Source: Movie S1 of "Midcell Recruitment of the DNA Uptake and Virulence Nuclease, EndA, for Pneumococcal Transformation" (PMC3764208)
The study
The authors use fluorescence microscopy of living Streptococcus pneumoniae to study EndA, a membrane-anchored nuclease that converts double-stranded DNA into single strands for uptake during transformation. EndA is already present before cells become competent (able to take up DNA). Competence is induced by adding the peptide pheromone CSP and lasts roughly 20 min in a culture.

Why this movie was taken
To follow EndA in individual living cells during competence, rather than in samples taken from a culture at separate times. The cells make a functional fusion of yellow fluorescent protein to the N terminus of EndA (YFP-EndA) and were treated with CSP. Yellow reports YFP-EndA; the grey image appears to be phase contrast, showing the cell outlines. Single panel with several separate cells, on an agarose slab. One image per minute for 28 min, with the clock printed in the frame; 0 min is an arbitrary time after competence induction, not the moment of CSP addition. Scale bar 1 µm.

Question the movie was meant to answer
How is EndA distributed within single cells during competence, and does this distribution change over time?

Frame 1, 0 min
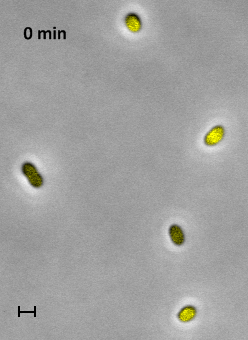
Each of these pneumococci carries EndA in its membrane, with the nuclease domain outside and the N-terminal YFP presumably on the cytoplasmic side. In competent cells, EndA degrades one strand of captured double-stranded DNA so that the other can enter. From other work, CSP acts through the ComD/ComE two-component system and the sigma factor ComX to switch on the late genes, including those for the DNA receptor ComEA and the channel ComEC. EndA is already present before that switch, so competence could control it by recruiting it to the uptake machinery rather than by making more. The movie tests this by asking whether YFP-EndA stays dispersed or gathers at a site, such as midcell, and for how long.

At this arbitrary starting point, YFP-EndA is spread through all five cells, with fine graininess but no convincing focus or midcell band. That fits a protein dispersed around the membrane, since cells barely a micrometre wide project their upper and lower membranes over the whole cell area. The uppermost cell is the least even, with less EndA at one pole, which could be membrane organisation or a tilted cell. Three cells are about twice as bright as the other two, probably because they hold more fusion protein, although focus could contribute. The longest, dim cell has a slight waist and is probably further along its division cycle. The frame alone cannot show which cells are already competent.

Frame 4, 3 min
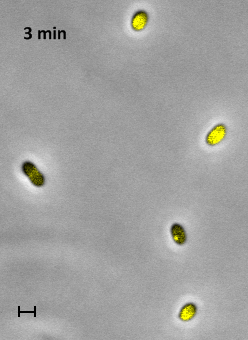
One pneumococcus now concentrates part of its EndA at a single site. The shorter of the two dim cells still shows dispersed YFP-EndA at 2 min, but by 3 min it has one compact focus beside its lateral edge, between midcell and a pole. The rest of that cell looks somewhat dimmer, which favours redistribution of existing EndA over new synthesis. A membrane protein can typically diffuse across so small a cell within seconds to tens of seconds, so capture at a fixed site could build a focus within a minute. Competence-induced uptake proteins may provide that anchor, but a passing cluster or a shift in focal plane could look similar, and one frame cannot show whether the focus is stable.

The long, dim cell has no distinct focus. The three bright cells remain filled with signal, near display saturation, so small clusters could be hidden there. If this is recruitment, the cells are not doing it in step.

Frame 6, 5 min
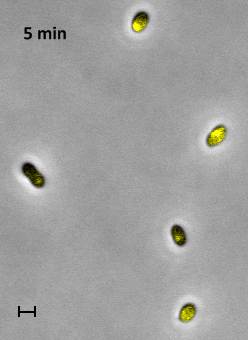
In two of the bright cells, EndA now becomes unevenly distributed. In the uppermost cell, YFP-EndA filled most of the cell at 3 min, leans toward one end at 4 min, and by 5 min forms a bright patch near that pole, with the opposite half about three times dimmer. The brightest cell forms a patch beside one flank close to midcell at 4 min, and it is still there, broader, at 5 min. Such shifts within two minutes fit existing EndA diffusing through the membrane and being retained at one place, possibly by competence-induced uptake proteins. In the uppermost cell, tilt could exaggerate the effect, since that pole was already poor in EndA.

The short, dim cell tempers a firm capture model. Its compact focus at 3 min is broader and has moved inward from the flank at 4 min, then is a weaker patch at about the same place at 5 min. EndA may be bound loosely, or its cluster may be moving around the membrane. The long, dim cell shows a faint patch in one half at 5 min, and the lowermost cell stays broadly filled.

The signal in all five cells drops by roughly 10 to 30% in the single minute from 3 to 4 min. Such a shared step looks more like focus or illumination than bleaching, so it cannot be read as EndA loss; it also relieves saturation, so the bright cells' patches could be slightly older than they look.

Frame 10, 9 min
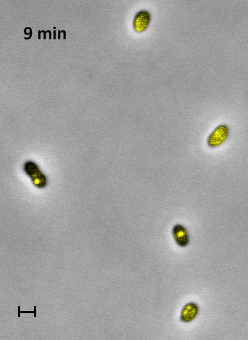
EndA is gathering into clusters in both dim cells, but has not yet settled at one site. In the long cell, YFP-EndA forms a focus in one half at 6 min, becomes diffuse by 8 min, then reappears at 9 min as a more compact spot at the lateral edge of that same half, with a weaker patch nearer the cell's waist. These spots lie about halfway between waist and pole, which is the middle of one future daughter, so the anchor could be tied to a future division site; that is a guess. In the shorter cell, EndA sits in two patches at 6 min, in one focus toward an end at 7 min, and almost evenly at 8 min. By 9 min a bright focus lies just beyond midcell, in the opposite half.

Either weakly held clusters dissolve and re-form, or intact clusters wander around the membrane and out of focus; all five cells dim by roughly 10 to 25% at 8 min, so a focus contribution is plausible. One-minute sampling cannot separate these.

The bright cells hold EndA a little longer at first. The uppermost cell's polar patch persists through 7 min and the brightest cell's near-midcell flank patch is still clear at 7 min, so each lasts about three minutes. By 8 to 9 min both have largely evened out, although the uppermost still holds less EndA at one pole. The lowermost cell only becomes patchier. Signal in all cells rose again at 6 min, so the earlier dimming was not bleaching.

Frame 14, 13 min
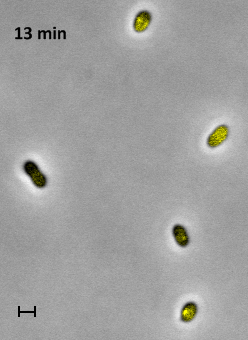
EndA keeps gathering into clusters and losing them, and each cell does so on its own schedule. The long cell holds its lateral YFP-EndA focus at nearly the same place through 10 min. The focus is gone by 11 min, a weaker patch shows in the same half at 12 min, and only faint, diffuse signal remains there at 13 min. The shorter cell's focus gives way to a broad patch across midcell at 10 min and a central haze at 11 min. A compact focus then appears at its lateral edge at 12 min and is only a weak patch there at 13 min.

Because one cell has a focus while the other does not, a focus shift shared by the whole field, which I raised earlier, cannot be the full explanation. Brief, reversible binding to uptake proteins or DNA would fit, but so would intact clusters moving around the curved membrane.

In the lowermost cell, EndA now concentrates in a patch beside one flank near midcell, recurring from 11 to 13 min. The brightest cell holds somewhat more EndA along one flank at 10 to 11 min, the flank opposite its earlier patch, then is broadly filled again.

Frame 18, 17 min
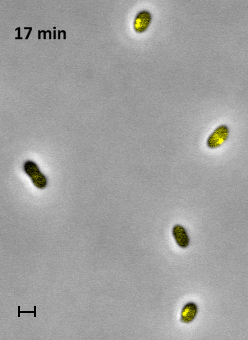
EndA now clusters in all three bright cells while both dim cells are largely dispersed, so clustering is staggered between cells. In the uppermost cell, YFP-EndA forms a compact focus beside one flank at midcell at 14 min and keeps it there, with only small shifts, through 17 min. The brightest cell shows a faint, broad enrichment beside one flank near midcell at 14 min, nearly loses it at 15 min, then has a compact focus in the same region at 16 min that remains at 17 min. It had no comparable spot a minute earlier, so fading of a saturated background cannot easily explain this one.

Like the bright cells' early patches, these foci outlast the one-minute flicker of the dim cells, which makes retention by an anchor, possibly ComEA or other uptake proteins, more plausible. Their position near midcell hints that the anchor lies near the division zone, and in other work pneumococcal transformation proteins are organised at midcell [PMC10714784]. Retention is still not permanent: the lowermost cell's patch looks more central at 14 to 15 min, spreads at 16 min and returns to the flank at 17 min. The short dim cell's weak patch disperses after 14 min, perhaps as its competence wanes, though bleaching could hide a faint cluster.

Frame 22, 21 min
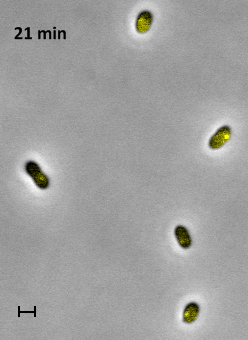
EndA is still exchanging between dispersed and clustered states, and a cell can build a new cluster after appearing to have stopped. In the short dim cell, YFP-EndA is dispersed through 18 min, gathers by 19 min into a strong focus beside one flank between midcell and a pole while the opposite end darkens, then weakens at 20 min and is nearly even again by 21 min. That coupled dimming again favours redistribution over synthesis, and the return corrects my guess that this cell's competence was waning.

The brightest cell keeps its midcell flank focus through 18 min. At 19 min the compact spot is replaced by a band stretched along that flank, and at 20 to 21 min a focus sits on the same flank about 0.3 µm closer to a pole. The band between the two positions favours a cluster sliding along the membrane, though dissolving and re-forming is not excluded. An anchor fixed at the division zone is therefore less likely for this cell; a mobile anchor, perhaps uptake proteins or bound DNA, would fit.

The uppermost cell's midcell focus weakens but stays in place through 20 min, about six minutes in all, and has spread by 21 min. The lowermost cell's flank patch is compact through 20 min and then fades, while the long cell regains a faint cluster in its usual half.

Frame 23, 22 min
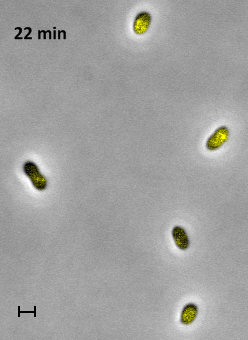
EndA shows no clear release in the brightest cell over this minute: YFP-EndA's flank focus stays at the same place, nearer one pole, and only stands out less from a brighter cell. Signal rises by roughly 30 to 50% in all five cells at once, which points to refocusing or illumination rather than to synthesis, and it pushes the focus toward saturation. The broader patch, reaching inward across that half of the cell, therefore need not mean that EndA is leaving its anchor.

The lowermost cell is a better case for loosening, because its flank patch loses brightness while the rest of the cell gains it, so EndA has probably spread there. The long cell shows two small weak patches in its usual half rather than one, still with less EndA in the other half. The short dim cell remains dispersed, and the uppermost keeps a broad bias away from one pole. One cell loosening is too little to call waning competence, since earlier clusters have returned after fading.

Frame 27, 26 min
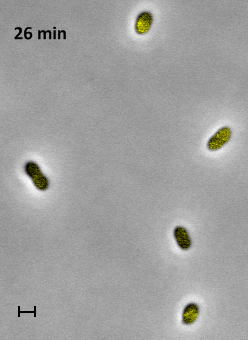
EndA returns to a largely dispersed state in the brightest cell, and the release takes about two minutes rather than one. Its flank focus, nearer one pole, is still compact at 23 min. YFP-EndA then weakens there at 24 min, is nearly even by 25 min, and stays so at 26 min. The long cell follows a similar course: its usual half holds a small lateral focus at 23 min, a fainter patch at 24 min, and only a slight bias afterward.

EndA probably spreads by diffusion once its binding partners are lost, inactivated or no longer holding it. Waning competence would explain this in two cells at once, but bleaching or a focus change could hide weak clusters, and earlier foci have returned. The short dim cell forms no new focus, the uppermost stays broadly filled away from one pole, and the lowermost remains patchy, so dispersal is not uniform.

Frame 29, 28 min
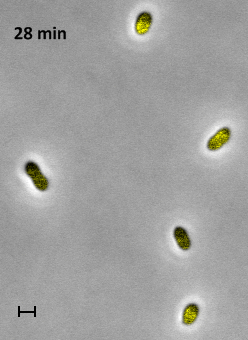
EndA stays dispersed in most of these pneumococci, and no cell builds a new compact focus from 26 to 28 min. YFP-EndA remains broadly spread in the brightest cell and nearly even in the short dim cell, while the long cell keeps only a modest bias toward its usual half. The lowermost cell's patchiness blends into a fuller distribution by 28 min, but the uppermost still holds less EndA at one pole.

All five cells brighten by roughly 20 to 50% over these two minutes, a shared change more likely from focus or illumination than from synthesis. Foci are still missing despite it, so bleaching alone, which I offered earlier, explains their loss poorly.

Sustained dispersal fits waning competence, with EndA probably released as its uptake partners are lost or inactivated. In other work, late-gene expression is confined to about 10 to 30 min after CSP addition [PMC3661451], but the clock's arbitrary zero prevents a direct match. Across the movie, EndA gathered reversibly and asynchronously, favouring temporary recruitment of existing protein; its anchor and each cell's competence state remain unseen.

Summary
EndA sits in the pneumococcal membrane, where it cuts double-stranded DNA so that one strand can enter. The protein exists before competence, so the cell can control it by moving it as well as by making more. At 0 min YFP-EndA was mostly dispersed in all five cells. The short dim cell gathered it into a focus at 3 min, and both dim cells then formed and lost foci from about 6 to 14 min. Two bright cells also held patches early: the uppermost near a pole and the brightest beside a flank near midcell, both at 4 to 7 min. Later the lowermost clustered from about 11 min, the uppermost at 14 to 20 min at midcell, and the brightest at 16 to 18 min near midcell. At 19 min that cell's focus stretched along its flank, and by 20 to 23 min it had one about 0.3 µm nearer a pole. The short dim cell formed another at 19 min. After 23 min clusters weakened, and none re-formed as a compact focus by 28 min. Reversible binding to the uptake machinery is a probable cause, but the binding partner was not imaged.

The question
EndA distribution does change within single cells. YFP-EndA alternates between a dispersed state and usually one dominant cluster, often at a flank near midcell or between midcell and a pole. Foci last from about one to six minutes, appear at different times in different cells, and can recur. The clearest frames are 3 and 19 min (short dim cell), 9 to 10 min (long cell), 14 to 17 min (uppermost) and 16 to 26 min (brightest). Brightness rises and falls in all five cells together (4, 6, 22 and 27 min), so it cannot be read as EndA gain or loss; changes within one cell relative to its neighbours are the safer evidence. The movie answers the localization question clearly for these cells, but only partly shows that competence causes it: there are no uninduced cells, competence marker or known induction time. Saturation may hide foci in bright cells before 4 min.

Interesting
1. The long cell holds more EndA in one half in every frame, and its clusters (6, 9 to 10, 12 and 19 to 24 min) form there. The strongest, at 6 and 9 to 10 min, lie about halfway from waist to pole, the middle of one future daughter. That half may hold more uptake proteins, perhaps at a future division site, or the cell may lie tilted. Confidence is high for the bias and low for its cause. Image EndA with labelled ComEA and FtsZ in three dimensions and track pole age.

2. All five cells lengthen by about 18 to 24% in 28 min at nearly constant width, a pace that would take over 90 min to double length. The long cell's waist deepens only slightly, without separation, and the brightest cell gains a faint one. From other work, the competence protein ComM inhibits the start of division and final constriction [PMC5696345], so this could be that delay, or simply slow growth on the slab. Confidence is low; compare untreated and *comM* mutant cells.

3. The uppermost cell has less YFP-EndA at one pole in every frame from 0 min onward. This weakens a competence explanation for its standing polar bias, though not for its 4 to 7 min patch or its 14 to 20 min focus. A membrane domain excluding EndA is possible, but tilt or channel offset is likelier. Use a uniform membrane dye and aligned z-stacks.

